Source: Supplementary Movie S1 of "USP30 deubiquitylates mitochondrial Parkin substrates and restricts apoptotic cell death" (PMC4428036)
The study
The authors use cultured human hTERT-RPE1 epithelial cells overexpressing YFP-Parkin, a ubiquitin ligase, to study how ubiquitin addition and removal at mitochondria relates to the fate of mitochondria and cells after mitochondrial depolarization. PINK1 is a kinase known from earlier work to act upstream of Parkin.

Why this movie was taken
Cells were transfected for 72 h with siRNA, then given CCCP (10 µM in the methods), which depolarizes mitochondria, and filmed live. Left panel, labelled NT1: non-targeting control siRNA. Right panel, labelled PINK1: siRNA against PINK1. Grey is YFP-Parkin. Pink/magenta is DRAQ7, a membrane-impermeable dye in the medium that marks dead cells. Widefield imaging, 20× objective. The printed clock runs from 00:00 to 24:00, read as hours:minutes; with 49 frames this fits one frame every 30 min. No scale bar is visible in the frames shown.

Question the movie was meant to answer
How do the YFP-Parkin signal and DRAQ7 labelling behave over time in CCCP, and do control and PINK1-siRNA cells differ?

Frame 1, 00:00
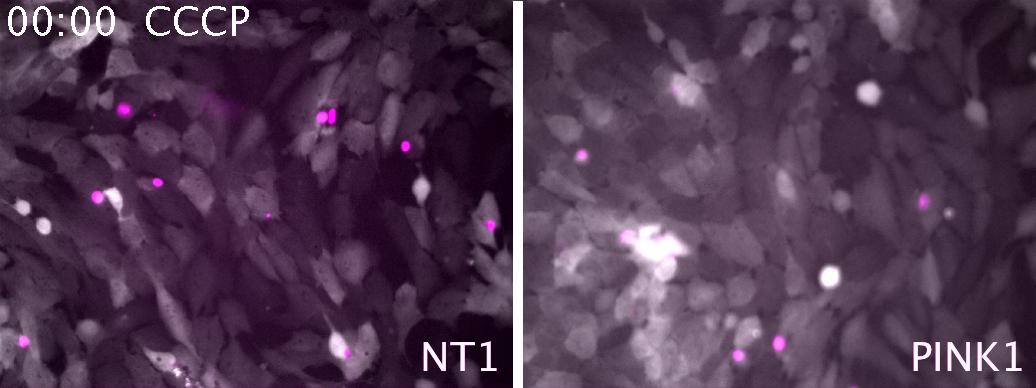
In a healthy RPE1 cell, Parkin is a mostly autoinhibited ubiquitin ligase in the cytosol. From other work, polarized mitochondria import PINK1 and have it cleaved and degraded. When CCCP carries protons across the inner membrane and collapses its potential, PINK1 stabilizes on the outer membrane and phosphorylates ubiquitin and Parkin, which recruits and activates Parkin there. Parkin then ubiquitinates outer-membrane proteins, marking the organelle for mitophagy, though strong, sustained activity could instead push the cell toward death. Silencing PINK1 removes the trigger while leaving YFP-Parkin and the CCCP stress in place, so it tests which responses need the pathway.

At clock zero, both populations look like resting, near-confluent epithelium. YFP-Parkin fills the flat, polygonal or spindle-shaped cells smoothly, with no mitochondrial pattern resolved at this magnification, and its level varies widely between neighbours. Most cells exclude DRAQ7; the few compact labelled nuclei in each panel belong to cells that had already lost membrane integrity, probably from culture or transfection, and set the baseline. Bright, rounded cells without DRAQ7 are still sealed; they may be mitotic or loosely attached, and their thickness alone would concentrate the YFP signal. The PINK1-siRNA field also holds a bright, piled-up cluster, so raw brightness is a poor comparison between panels.

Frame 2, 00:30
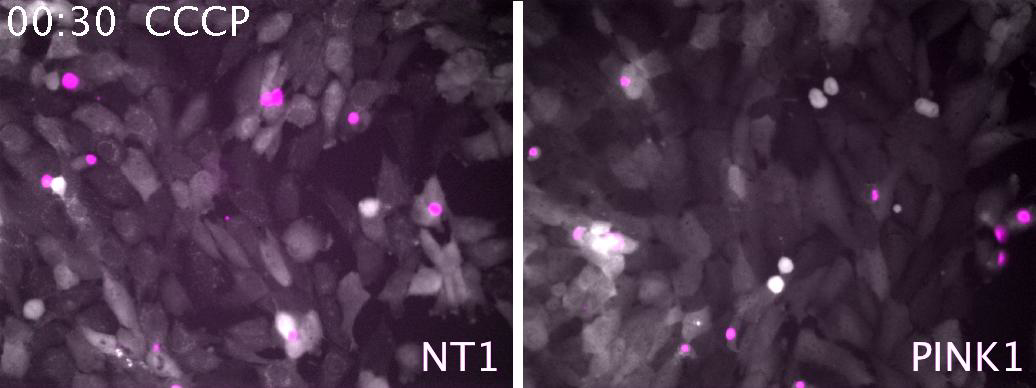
In control cells, Parkin may be starting to leave its even cytosolic distribution. Several NT1 cells now show faint grain or a rim of YFP-Parkin around the nucleus, where RPE1 mitochondria are dense, while most PINK1-siRNA cells stay smooth. That would fit PINK1 building up on depolarized mitochondria and recruiting Parkin, which in other cells takes tens of minutes to a few hours. Focus also differs between the frames, so this is still tentative.

In the PINK1-siRNA field, two bright, DRAQ7-negative round cells have each become a pair of similar round cells. They were evidently mitotic and completed division in CCCP, so loss of mitochondrial potential has not quickly stopped the cell cycle machinery, with glycolysis probably supplying ATP.

Neither population shows a wave of death. Most DRAQ7-labelled nuclei are the original ones, and those at the far edge of the PINK1-siRNA field came into view as the field moved.

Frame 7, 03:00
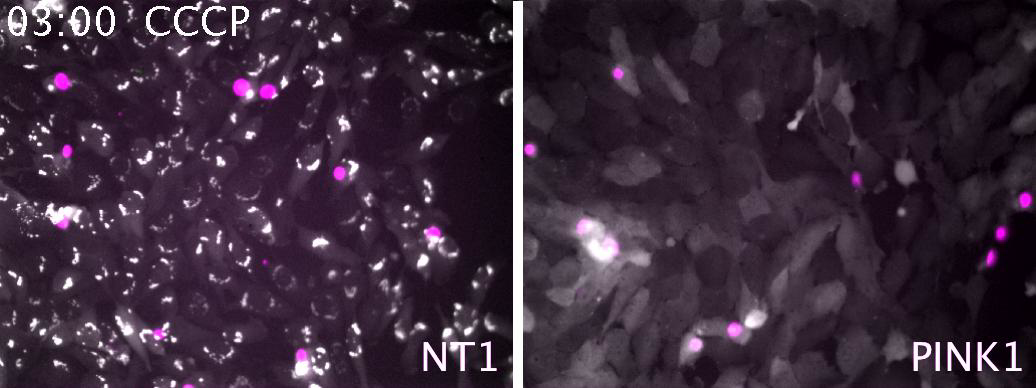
Control cells have now moved Parkin from the cytosol onto what are almost certainly their depolarized mitochondria, confirming the tentative recruitment noted at 00:30. By 01:00 many cells carry YFP-Parkin specks around the nucleus, and by 01:30 nearly all do, while their cytosol dims. The bright spindle-shaped cells lag, perhaps because their larger Parkin pool takes longer to capture. This fast, near-complete switch fits the known feedforward loop, in which PINK1 makes phospho-ubiquitin, Parkin binds it and adds more ubiquitin for PINK1 to phosphorylate.

A slower phase follows: from 01:30 to 03:00 the specks merge into perinuclear crescents and clumps. In other cells, ubiquitin-binding p62 and microtubule transport gather Parkin-coated mitochondria this way. Clumping alone does not show mitophagy.

PINK1-silenced cells keep Parkin diffuse in the same CCCP, so the relocation needs PINK1. The central pair of daughters elongates and respreads. DRAQ7 shows no wave of death in either population, so Parkin recruitment is not immediately lethal.

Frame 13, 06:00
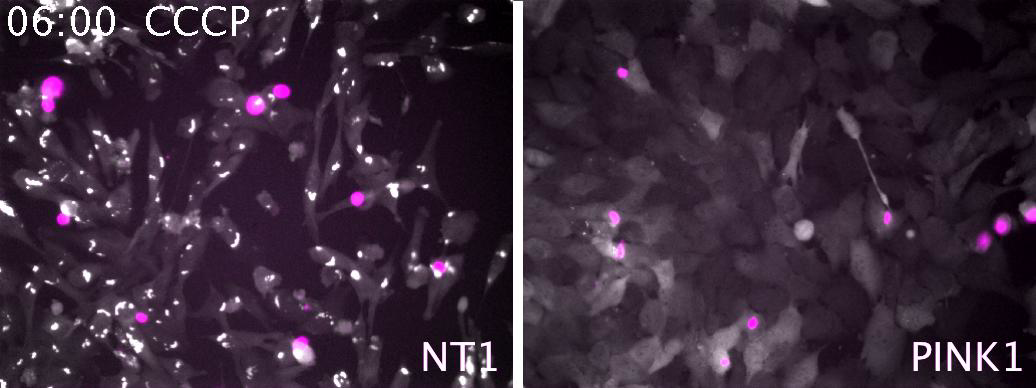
Control cells are now losing their spread shape, the first visible cost of this response. Parkin-coated mitochondria finish collapsing from perinuclear crescents into one or a few compact foci by about 04:00. From about 04:30 the cell bodies narrow into spindles with thin tails, and gaps open and widen in the sheet. Some cells shrink into small, lobed bodies that still exclude DRAQ7, as early apoptotic cells would. DRAQ7-positive nuclei remain about as few as before, so retraction precedes any wave of membrane rupture. Weakening adhesion or early caspase activity could drive it, but neither is measured. The cytosolic YFP haze looks stronger in narrowed cells; thickening or some Parkin release could explain that.

PINK1-silenced cells stay spread and mostly diffuse in the same CCCP, and they still divide: a cell that rounds at 03:00 is a pair by 03:30, and another rounds at 06:00, probably entering mitosis. The retraction thus tracks with PINK1, not depolarization alone. Fine specks in a few cells beside the dispersing bright cluster may reflect residual PINK1.

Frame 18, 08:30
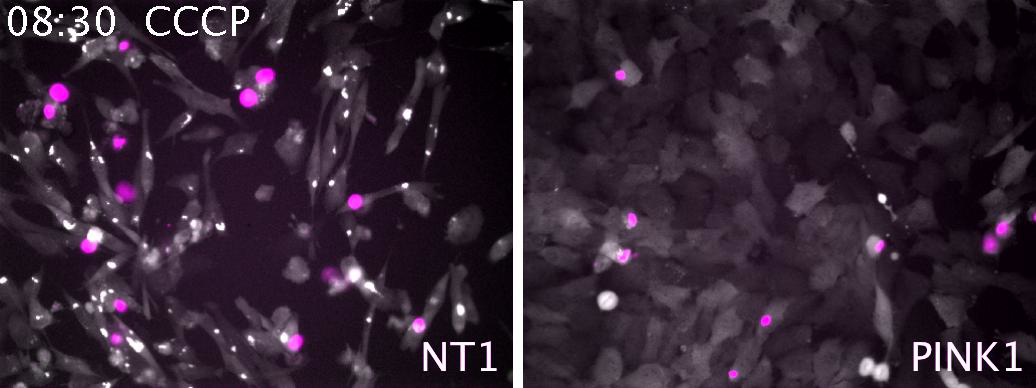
Control cells are now crossing from retraction into visible death. Some narrowed cells round up and break into lobes, and DRAQ7-labelled nuclei rise from about nine to about fourteen, with most new labelling from 07:30. One clustered cell rounds by 07:00 and becomes lobed by 07:30, and a small, irregular DRAQ7-positive body lies beside its still-sealed lobes at 08:00. This order suggests apoptosis followed by secondary membrane rupture, though caspase activity is not measured. Some blurred labelled nuclei may be detached cells drifting above the focal plane.

Surviving control cells carry fewer Parkin foci, and a few look almost smooth. Merging, mitophagy, Parkin release or loss of cells could each contribute; the movie does not separate them.

PINK1-silenced cells keep Parkin diffuse and their sheet largely intact, with no clear rise in DRAQ7 labelling. Division continues in CCCP: round cells in mid-field, near the far edge and near the lower edge become pairs by 06:30, 07:00 and 08:30. Death therefore tracks with PINK1 so far. One cell is tethered by a long, thin tail that breaks into beads by 08:00, leaving a bright tip behind; its body stays sealed, so this looks like a torn tail rather than a death.

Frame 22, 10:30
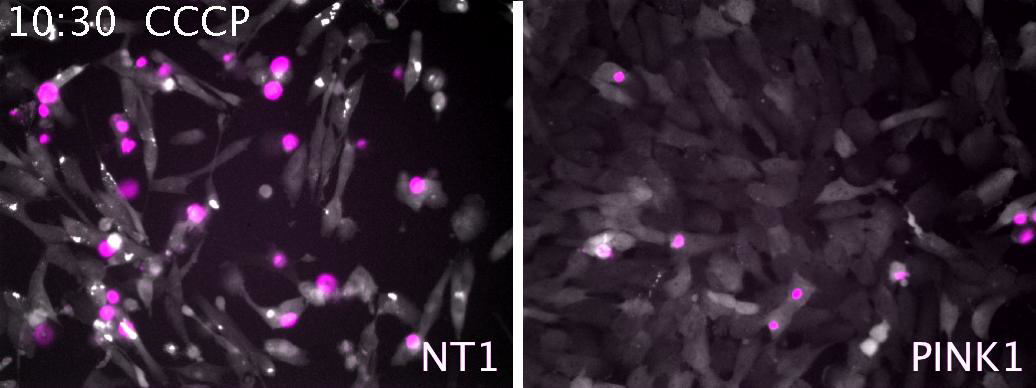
Death is now spreading through the control population, while some survivors lose their Parkin foci. DRAQ7-positive nuclei nearly double, from about fourteen to roughly twenty-five, rising steadily across the field rather than in one burst. One clustered, lobed cell is sealed at 09:00, takes up DRAQ7 faintly by 09:30 and strongly by 10:00, again putting fragmentation before membrane rupture. The asynchrony probably reflects cell-to-cell differences in Parkin level or death threshold.

At least two attached, DRAQ7-negative control cells keep their thin processes as their compact foci fade over 09:00 to 10:30. Cell loss therefore cannot be the whole explanation for fewer foci. Mitophagy would fit, since acidic lysosomes dim YFP, but Parkin release or deubiquitination would too.

PINK1-silenced cells gain almost no DRAQ7 labelling and keep Parkin mostly diffuse, with isolated specks. Their sheet stays continuous, though many cells look more elongated. One round cell becomes a pair by 09:00 and its daughters respread; two others round by 10:00 and pair by 10:30, so division persists.

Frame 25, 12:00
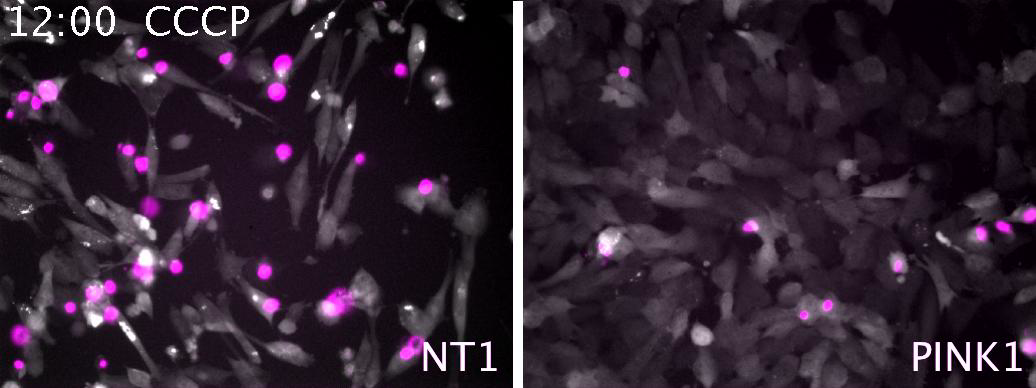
Control cells keep dying one by one, taking DRAQ7-positive nuclei from about twenty-five to just over thirty. In the cluster beside the central gap, one shrunken cell holds only a trace of dye at 10:30 and has a compact, strongly labelled nucleus by 11:00, so final membrane failure takes no more than about half an hour.

The surviving control cells are diverging. Several look smooth for YFP-Parkin, and a few appear broader by 12:00, perhaps re-adhering; others keep dense foci. One attached cell's compact focus remains bright but looks less consolidated at 12:00. Parkin clumping is thus not an immediate death sentence, though why some cells survive is unresolved.

PINK1-silenced cells keep proliferating with Parkin mostly diffuse. Next to an old DRAQ7-positive nucleus, a cell rounds by 11:00, becomes a pair by 11:30 and begins respreading by 12:00. Labelled nuclei hardly increase; several shift relative to neighbours, so they may be corpses carried by moving live cells.

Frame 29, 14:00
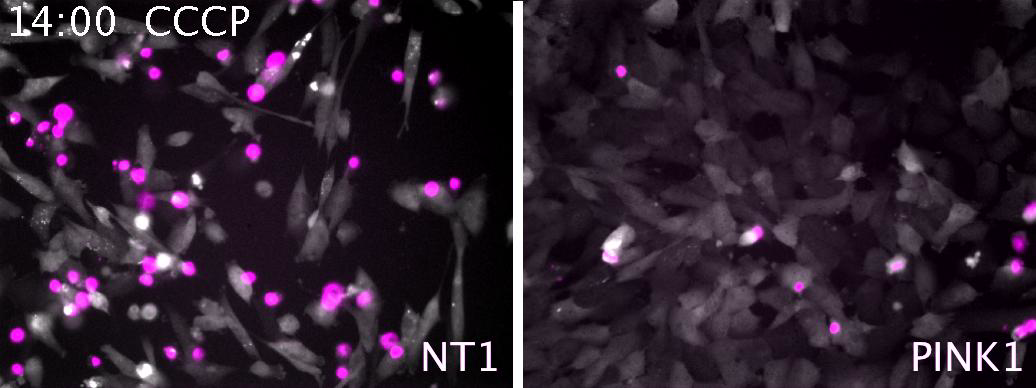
Control cells continue to die asynchronously, with DRAQ7-positive nuclei rising from just over thirty to about forty-five. Beside the central gap, a cell still carrying dense Parkin foci pulls in at 12:30, is a compact ball by 13:00 and irregular by 14:00, yet excludes DRAQ7 throughout. Two sealed, shrunken bodies near the far edge take up dye one after the other from 13:00. Both fit collapse before membrane rupture, as in apoptosis, and show that DRAQ7 undercounts cells already committed to death.

Many attached control survivors now have mostly smooth YFP-Parkin, and a few extend broad, jagged edges, which strengthens the case for re-spreading. Selective loss of Parkin-clustered cells and loss of foci within survivors probably both contribute.

PINK1-silenced cells keep Parkin diffuse and their DRAQ7 count near ten. One round cell becomes a pair by 12:30 and its daughters respread by 13:30; another pair appears at 13:00. The bright tip torn from the tethered cell hours earlier turns lobed beside the older corpses by 14:00 without taking up DRAQ7. It is probably an anucleate fragment with no chromatin to bind dye, so its breakdown is not a new cell death.

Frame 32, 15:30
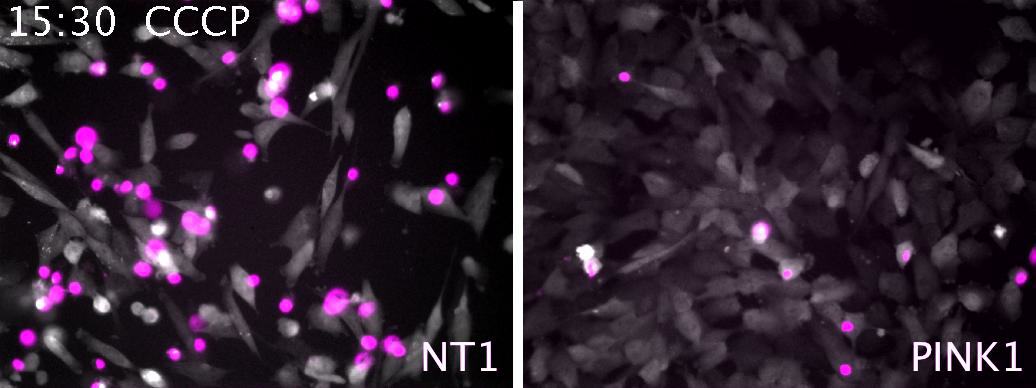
Control cells are still dying, now more slowly: DRAQ7-positive nuclei rise from about forty-five to roughly fifty. The sealed ball noted beside the central gap, compact by 13:00, is probably the body that shifts against labelled neighbours and first takes up dye at 15:00. If so, membrane failure trails collapse by about two hours, consistent with apoptosis followed by secondary rupture.

One elongated cell carrying a row of bright foci at 14:00 pulls within half an hour into a compact body against neighbouring corpses. Its Parkin clumps stay distinct through 15:30, and the overlapping corpses hide whether dye has entered it, so this could be contraction rather than death.

Retraction is not always terminal. Near the far edge, a thin, grainy control cell pulls into a tadpole shape at 14:30, then becomes a plumper, smoother spindle by 15:30, still excluding DRAQ7. Other smooth survivors keep their shape or extend jagged edges, so the remaining population is probably enriched for cells that have dispersed or cleared Parkin-coated mitochondria.

PINK1-silenced cells keep their sheet and diffuse Parkin. Labelling stays near ten nuclei, though one bright, already labelled cell becomes lobed by 15:30.

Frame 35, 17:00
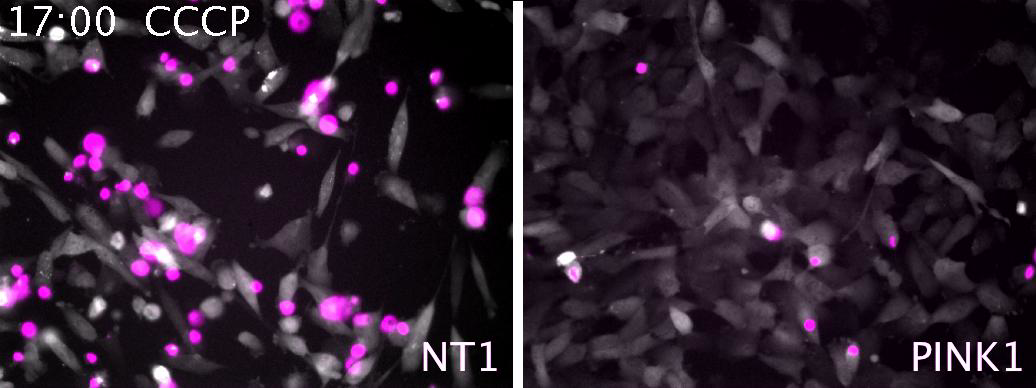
Death among control cells is levelling off: DRAQ7-positive nuclei stay near fifty, with an occasional probable addition. Most vulnerable cells may already have died, leaving more resistant ones. The newly labelled dead cell beside the central gap holds a bright YFP body as its DRAQ7 signal strengthens. A separate corpse across the gap, labelled for hours, is displaced by 16:30 beside a live neighbour, which probably carried it.

Survivors remain mixed. One smooth control cell across the gap broadens from 16:00 to 17:00 and extends a long, jagged margin, as a re-adhering cell would. Another, with dense, separate Parkin clumps and no DRAQ7, comes clear of a corpse group by 16:30. It is probably the cell that compacted there at 14:30, so that contraction was reversible. The small, rounded body in the gap also remains sealed, so the plateau may not be permanent.

PINK1-silenced cells keep Parkin diffuse, show no rise in DRAQ7 labelling and still divide, with a round pair appearing at 16:30. Two labelled nuclei at the lower edge move past each other, supporting the earlier idea that motile live cells carry corpses. One bright cell stretches into a long, thin spindle without DRAQ7.

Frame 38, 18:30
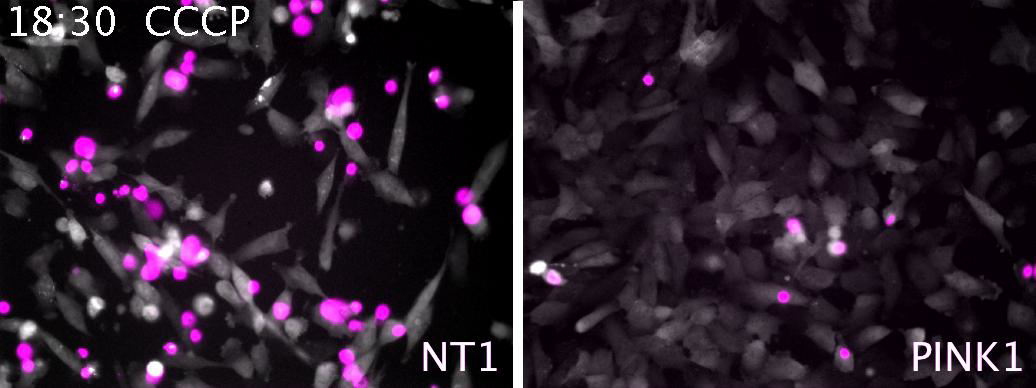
Surviving control cells are now migrating through a thinned population, with little further visible death. DRAQ7-positive nuclei stay near fifty, so the plateau extends. Smooth cells beside the central gap are the most active. One appears to slip past the foci-bearing cell by 18:00 and broadens into the gap by 18:30, while the jagged-edged cell across the gap becomes an elongated, migratory shape. Nearby corpses bunch together between 17:30 and 18:00, probably pushed or carried by live neighbours. Such motility shows that cytoskeleton and adhesion still work in CCCP, with ATP probably coming from glycolysis.

Dense Parkin clumps persist in the foci-bearing cell, which stays attached and excludes DRAQ7, so long-lasting Parkin clustering need not kill within this time. The rounded body in the gap also remains sealed but does not respread.

PINK1-silenced cells keep a continuous sheet, diffuse Parkin and no rise in labelling. One bright, plump cell becomes a pair by 18:00, so division still continues. The stretched spindle cell appears shorter and plumper by 18:30, more consistent with migration than collapse.

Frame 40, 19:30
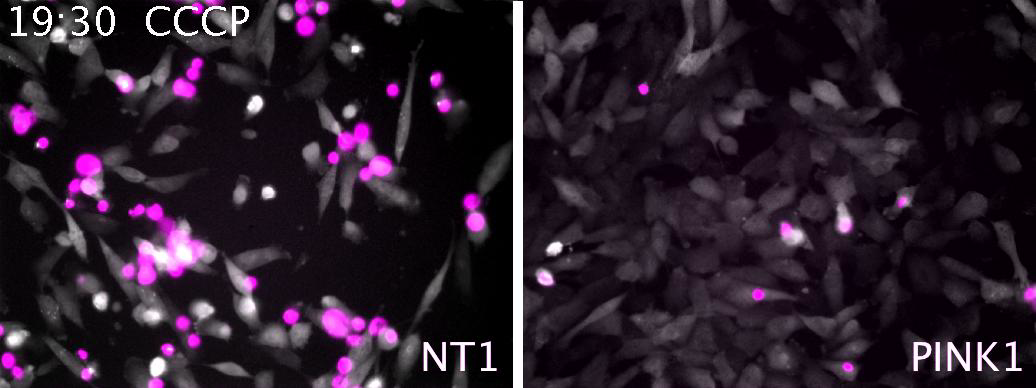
A control cell that had tolerated dense Parkin clumps for hours now collapses. Beside the central gap, the foci-bearing cell grows plumper by 19:00 with its clumps still distinct, and by 19:30 it is a compact, bright body that excludes DRAQ7. This qualifies the 18:30 view: prolonged clustering may delay death rather than be survivable, although a rounded cell can sometimes respread and the cause of collapse is not measured.

Smooth survivors stay motile. One appears to pull away from the large corpse cluster by 19:00 and cross into the gap, shortening as it nears the sealed round body, which is unchanged. Corpses on the opposite side of the gap rearrange, probably moved by neighbours. Labelled nuclei look slightly more numerous, but a group at the far edge probably drifted into view, so the death plateau broadly holds.

PINK1-silenced cells keep Parkin diffuse, their sheet intact and about ten labelled nuclei, several of them shifting among live neighbours.

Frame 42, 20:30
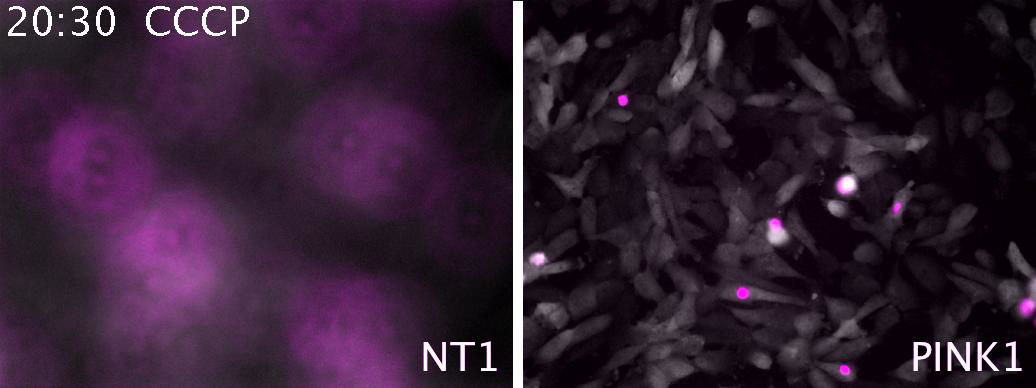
Control survivors are still moving and sometimes contracting at 20:00, but their state at 20:30 cannot be judged: that field is out of focus, so its broad DRAQ7 haze is not a new burst of death. By 20:00, a smooth, long-tailed cell near the large corpse cluster shortens and moves farther into the central gap. Across the gap, a thin spindle beside corpses contracts into a bright, compact body without DRAQ7; contraction alone does not show that it is dying. A true late death occurs closer to the field edge, where a small, bright, compact body that still excluded dye at 19:30 has a labelled nucleus against it at 20:00. Membrane failure thus continues singly during the plateau. The formerly foci-bearing cell stays compact and sealed, which makes quick respreading less likely.

PINK1-silenced cells remain mostly spread, with diffuse Parkin and about eight labelled nuclei in view. One bright, lobed body in mid-field already carried DRAQ7 on one side before 20:00 and rounds by 20:30, so it is an older corpse changing shape or being moved by neighbours, not a new death.

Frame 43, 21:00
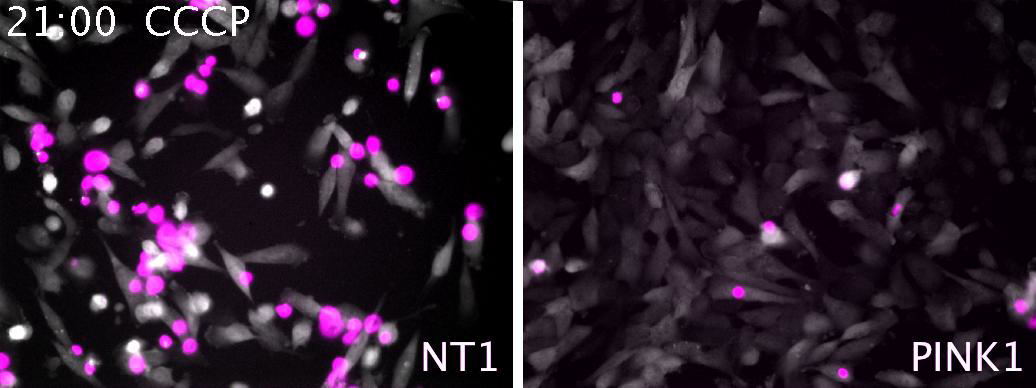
Control survivors remain alive and spread after most vulnerable cells have died. With the field back in focus, roughly fifty nuclei carry DRAQ7, within the plateau, so the 20:30 haze did not hide a burst of death. Most attached survivors show smooth YFP-Parkin. One keeps a broad, jagged margin in the central gap and others stretch as long spindles beside the corpses. Across the gap, where a spindle had contracted by 20:00, a thin, DRAQ7-negative cell is again extended from the corpses, so that contraction was probably reversible. Membrane integrity and adhesion therefore persist in CCCP. Whether survivors cleared their Parkin-coated mitochondria or Parkin simply came off cannot be told here.

Several compact, bright control bodies still exclude DRAQ7, including the long-lived round one in the gap, so committed cells may yet add to the count. A small labelled spot against a dim, rounded cell near the large corpse cluster has stayed small since about 17:30. It is more likely a dead fragment, attached or engulfed, than dye entering that cell's nucleus.

PINK1-silenced cells keep diffuse Parkin, a broad sheet and about eight labelled nuclei. The bright labelled corpse in mid-field stays compact, with no spread of death to its neighbours.

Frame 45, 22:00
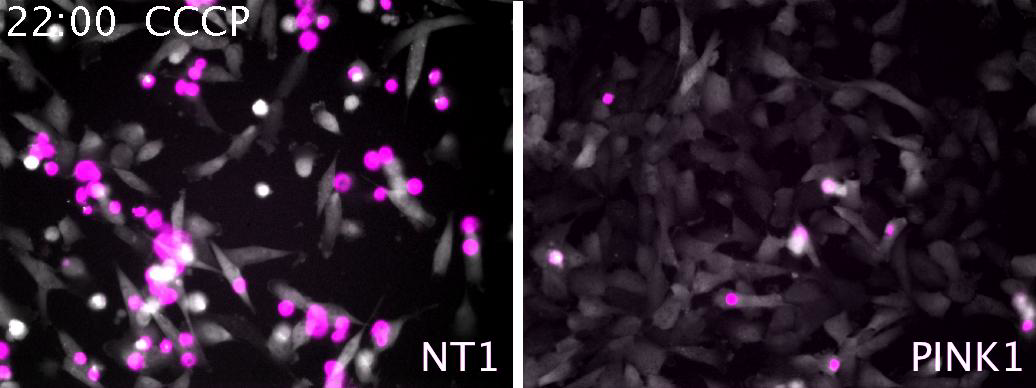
Control survivors are actively remodelling their shape and contacts, while death stays near its plateau, with roughly fifty to fifty-five DRAQ7-labelled nuclei. One group across the central gap comes apart by 21:30, releasing smooth-YFP cells; one of them shortens, and its thin, fan-like margin shifts from one side to the other by 22:00, as if choosing a new direction. The jagged-edged cell retracts, then elongates. Above the large corpse cluster, a short, bright cell lengthens and dims into a spindle, so compaction is still sometimes reversible. Actin-driven protrusion therefore still works after nearly a day in CCCP. One spindle carries a labelled nucleus along its side but keeps its YFP, suggesting an attached or engulfed corpse rather than its own death. The round body in the gap stays sealed.

PINK1-silenced cells keep diffuse Parkin and about eight labelled nuclei. One bright, already labelled body separates into a DRAQ7-positive part and a brighter, unlabelled part by 21:30, consistent with a corpse fragmenting. Near it, two plump lobes that elongate by 22:00 could be another division, though overlap is possible.

